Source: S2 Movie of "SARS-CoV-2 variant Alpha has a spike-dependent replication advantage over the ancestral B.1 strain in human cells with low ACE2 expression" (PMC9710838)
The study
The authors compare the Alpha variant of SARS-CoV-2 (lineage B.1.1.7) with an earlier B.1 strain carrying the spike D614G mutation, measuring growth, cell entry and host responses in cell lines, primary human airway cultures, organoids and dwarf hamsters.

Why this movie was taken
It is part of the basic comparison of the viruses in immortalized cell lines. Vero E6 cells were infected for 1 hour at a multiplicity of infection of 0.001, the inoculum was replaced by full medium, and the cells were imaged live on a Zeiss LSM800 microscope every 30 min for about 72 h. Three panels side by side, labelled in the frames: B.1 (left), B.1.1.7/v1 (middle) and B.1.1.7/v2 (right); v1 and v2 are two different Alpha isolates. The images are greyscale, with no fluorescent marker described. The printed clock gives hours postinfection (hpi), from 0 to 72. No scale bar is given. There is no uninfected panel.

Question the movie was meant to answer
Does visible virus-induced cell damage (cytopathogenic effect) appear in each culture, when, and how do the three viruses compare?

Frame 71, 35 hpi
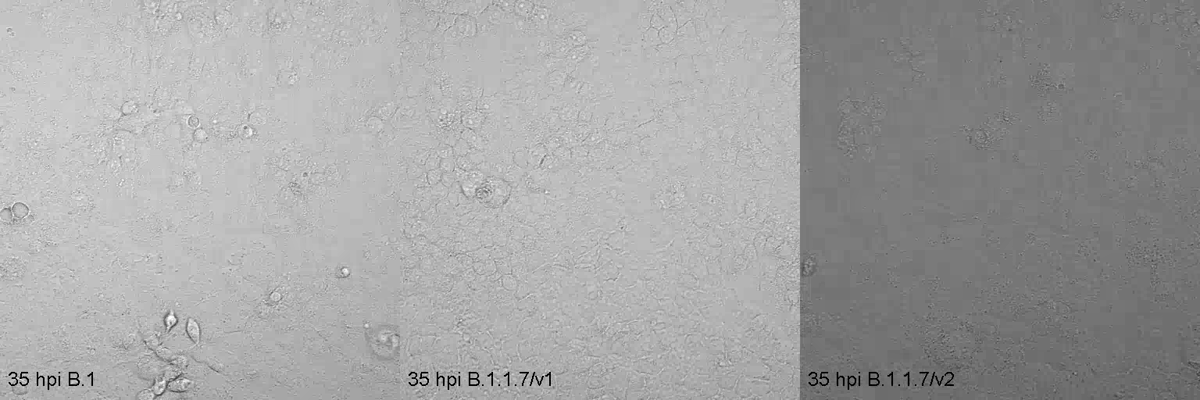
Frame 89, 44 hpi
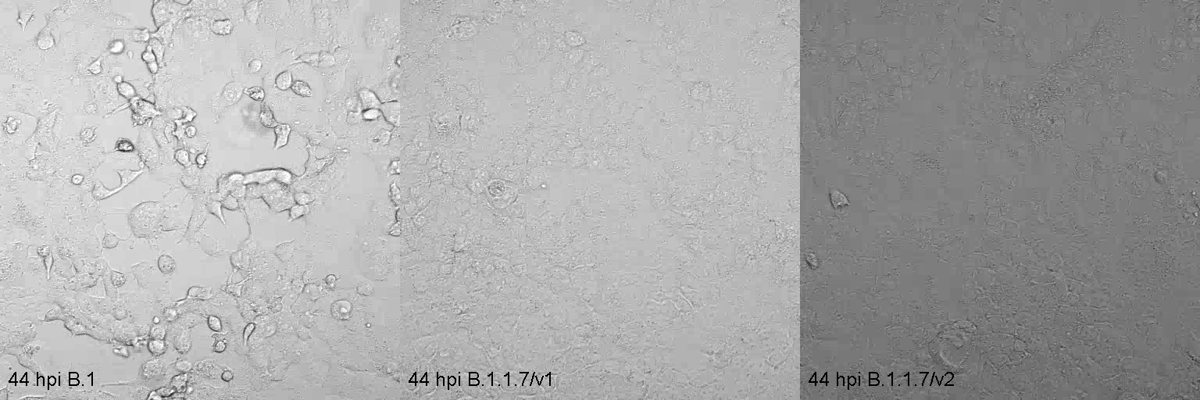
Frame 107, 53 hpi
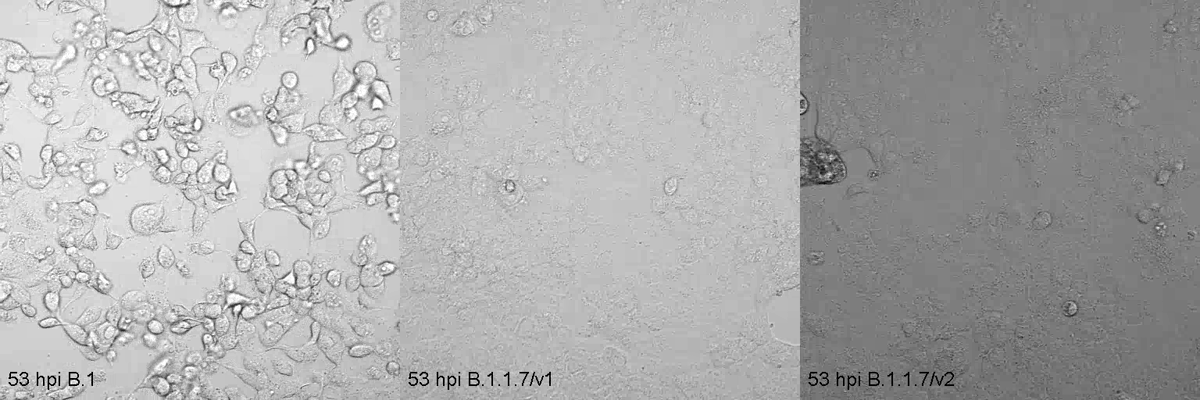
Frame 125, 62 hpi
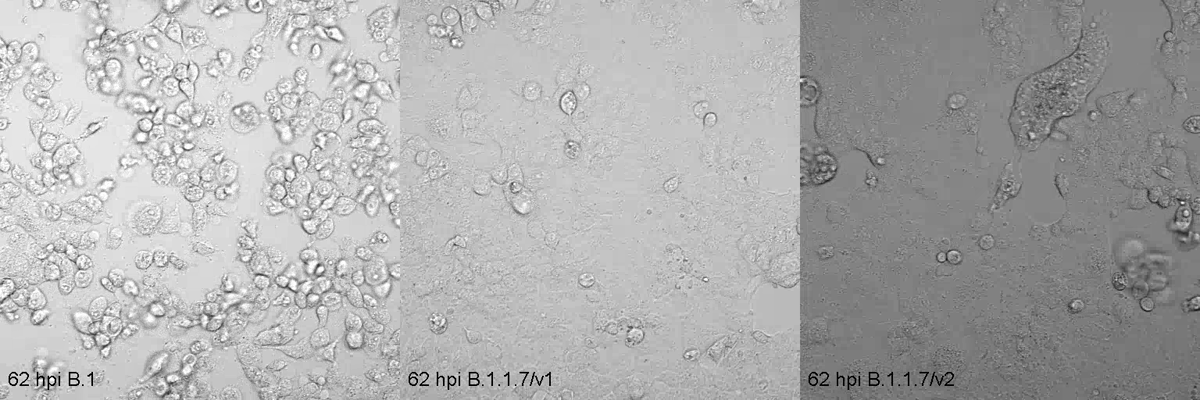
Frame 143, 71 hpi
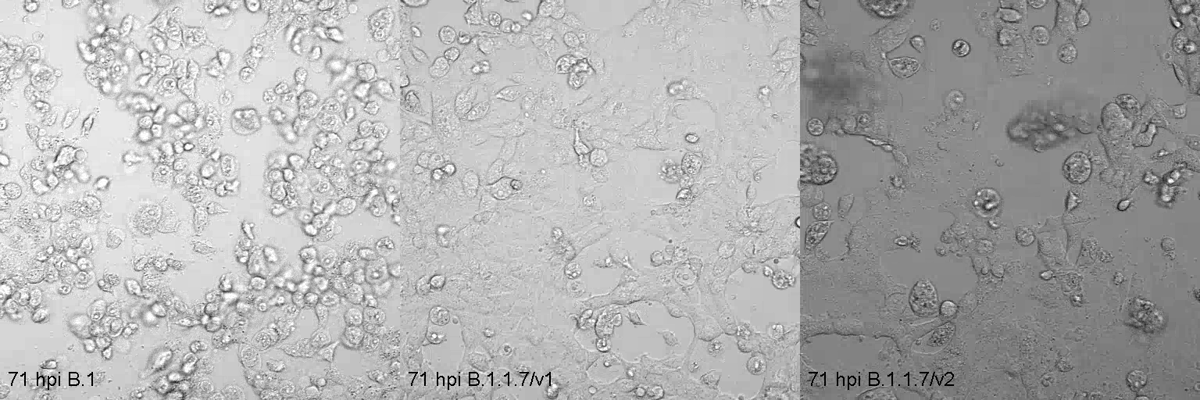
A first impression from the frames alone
Both Alpha isolates show delayed and slower sheet failure, by more than a modest dose error would readily explain. Seen: B.1 has clear foci by 33 to 35 hpi and is mostly rounded by 53 hpi. V1 and v2 first tear locally at about 50 to 51 hpi and still keep spread cells at 72 hpi. From the earlier summary, not these frames: a tenfold higher dose brought onset forward only slightly in B.1 and by a few hours in Alpha. Inference: if tenfold dose costs only a few hours, a lag of about 17 h would need a very large dose deficit, so slower replication, entry or spread, or adaptation of the B.1 stock to Vero E6, is more likely. Shared behaviour of two isolates makes a single bad stock less likely.

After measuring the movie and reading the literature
Alpha damages Vero cells later than B.1
In two movies at different doses, all four Alpha-infected fields of monkey cells fell apart about 17 to 25 hours later than the matching B.1 field, while a tenfold lower dose delayed B.1 by only about 6 hours; the paper already reports and plots this delay.

What cannot be tested here comes first: there is no B.1 dilution series, no uninfected panel, and no titre from the imaged wells. Cause and mechanism are therefore inferred.

The delay is real. In 4 of 4 Alpha fields (two isolates, two movies) the cell sheet fails later than in the B.1 field beside it. At the low dose B.1 shows foci at 32-35 h and is mostly rounded by 50-53 h; v2 first tears at 50 h and v1 opens a gap at about 52 h. Disrupted area reaches 20% at 43.5 h in B.1, 60.5 h in v2 and 68 h in v1, with non-overlapping bootstrap ranges between B.1 and Alpha. At the tenfold higher dose the times are 37, 59.5 and 59 h. The order of v1 and v2 depends on brightness normalisation and should not be read.

Is it more than a dose error? B.1 moves 6.5 h per tenfold dose, so the lag would need a deficit of hundreds- to thousands-fold. That supports the first reader, but rests on two doses with one field each. One premise is wrong: Fig 1B shows Alpha onset moving about 12-16 h per tenfold dose. A second argument, that dose cannot slow the collapse, failed my check. Alpha's curve is B.1's stretched 2.2-3.0 times, yet diluted B.1 already stretches 1.3 times, which compounds to a similar value.

The paper supplies stronger evidence: inocula were back-titrated, and genome and infectious titres of stocks did not differ significantly. In Fig 1B at the low dose, 6 of 6 v1 and 3 of 3 v2 points lie above all B.1 points; at the higher dose one v1 point lies within B.1 and v2 is not significant. Alpha releases at least tenfold less infectious virus at 16-24 h. Slower multiplication and spread is the best explanation. Alpha/v2 spike is less cleaved in Vero E6, but no test read here links that to the delay. Adaptation of B.1 is made less likely by low passage, sequencing and efficient cleavage.

The result is the paper's own, in text, figure and movie legends. An earlier paper saw a similar slow Alpha course against Beta. Others disagree: equal onset in Alpha and B.1.1, faster Alpha growth, strong damage by 48 h. The claim should stay with these isolates, this B.1 stock and these cells.

Left as new: only the collapse-rate measurement and the B.1 dose ruler, both weak.

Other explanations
1. Dose mismatch alone (about 8%). For: S2 Table of inocula could not be opened; at 1 h B.1 supernatant is near the detection limit and Alpha below it; the stretch test cannot exclude it. Against: back-titration, GE/PFU comparison, small B.1 dose shift, two isolates.
2. B.1 stock adapted to Vero E6 (about 10% as a major contributor). For: Vero passage selects S1/S2-site mutants with large plaques (PMC7654748), and B.1 plaques are larger. Against: stocks from passage 1-2 virus, sequenced, extra mutations under 20% of reads; B.1 spike is cleaved in Vero E6, about 50% vs about 17% for Alpha/v2 (Fig 5C).
3. Less cell killing per infection (about 15% as a contributor). For: at 48 h v1 has about 6.2 vs 6.4 log PFU/ml, while the v1 sheet is intact (0.018 vs 0.484). Against: separate experiments, not the same wells; v2 titre at 48 h is about a log lower, so this holds for 1 of 2 isolates; in PMC9038516 release precedes CPE.
4. Imaging artefact (under 3% for the delay). Panel brightness explains the v1/v2 order, not the delay in both movies.

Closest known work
Nearest: PMC9710838 (source, opened): the same delay in the same movies. Left over: only the collapse-rate measure and the B.1 dose scale.
PMC8227137 (opened): two Alpha isolates, Vero E6, MOI 0.01; low-level CPE at 48 h, no gross clearing at 72 h, versus advanced clearing at 48 h with Beta. Same slow course; no B.1, fixed time points.
PMC9038516 (opened): non-VOC B.1.1 and Alpha both first showed CPE at 56 h at MOI 0.0001. Conflicts with a general Alpha delay; coarse sampling.
PMC11477365 (opened): Alpha 70-80% rounded, detached or lysed at 48 h at MOI 0.001, much faster than here. No B.1.
PMC9951254 (opened): Alpha replicated fastest at 72 h in Vero E6 and formed syncytia-like cells. Conflicts.
PMC8716835 (opened in passages): two Alpha strains replicated earlier in Vero E6 than Beta, Gamma, A.27 and a historical B strain. Conflicts; comparator lacks the B.1 background.
PMC7654748 (opened): Vero E6 adaptation at the furin site; bears on rival 2.

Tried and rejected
'Slower collapse argues against dose': tested by shift-only against shift-plus-stretch fits and withdrawn as decisive, since B.1 itself stretches 1.3 times per tenfold dose. 'Maximum slope about half' in the S2 movie: dropped as censored at movie end. 'v2 fails before v1': dropped, depends on normalisation. The 0.12 threshold: too strict for most Alpha fields. 5% onset: baseline creep. 'Only a few hours per tenfold dose in Alpha': contradicted by Fig 1B. Frame repetition: rejected. PMC11316578: opened, covers wild type, Delta and Omicron only.

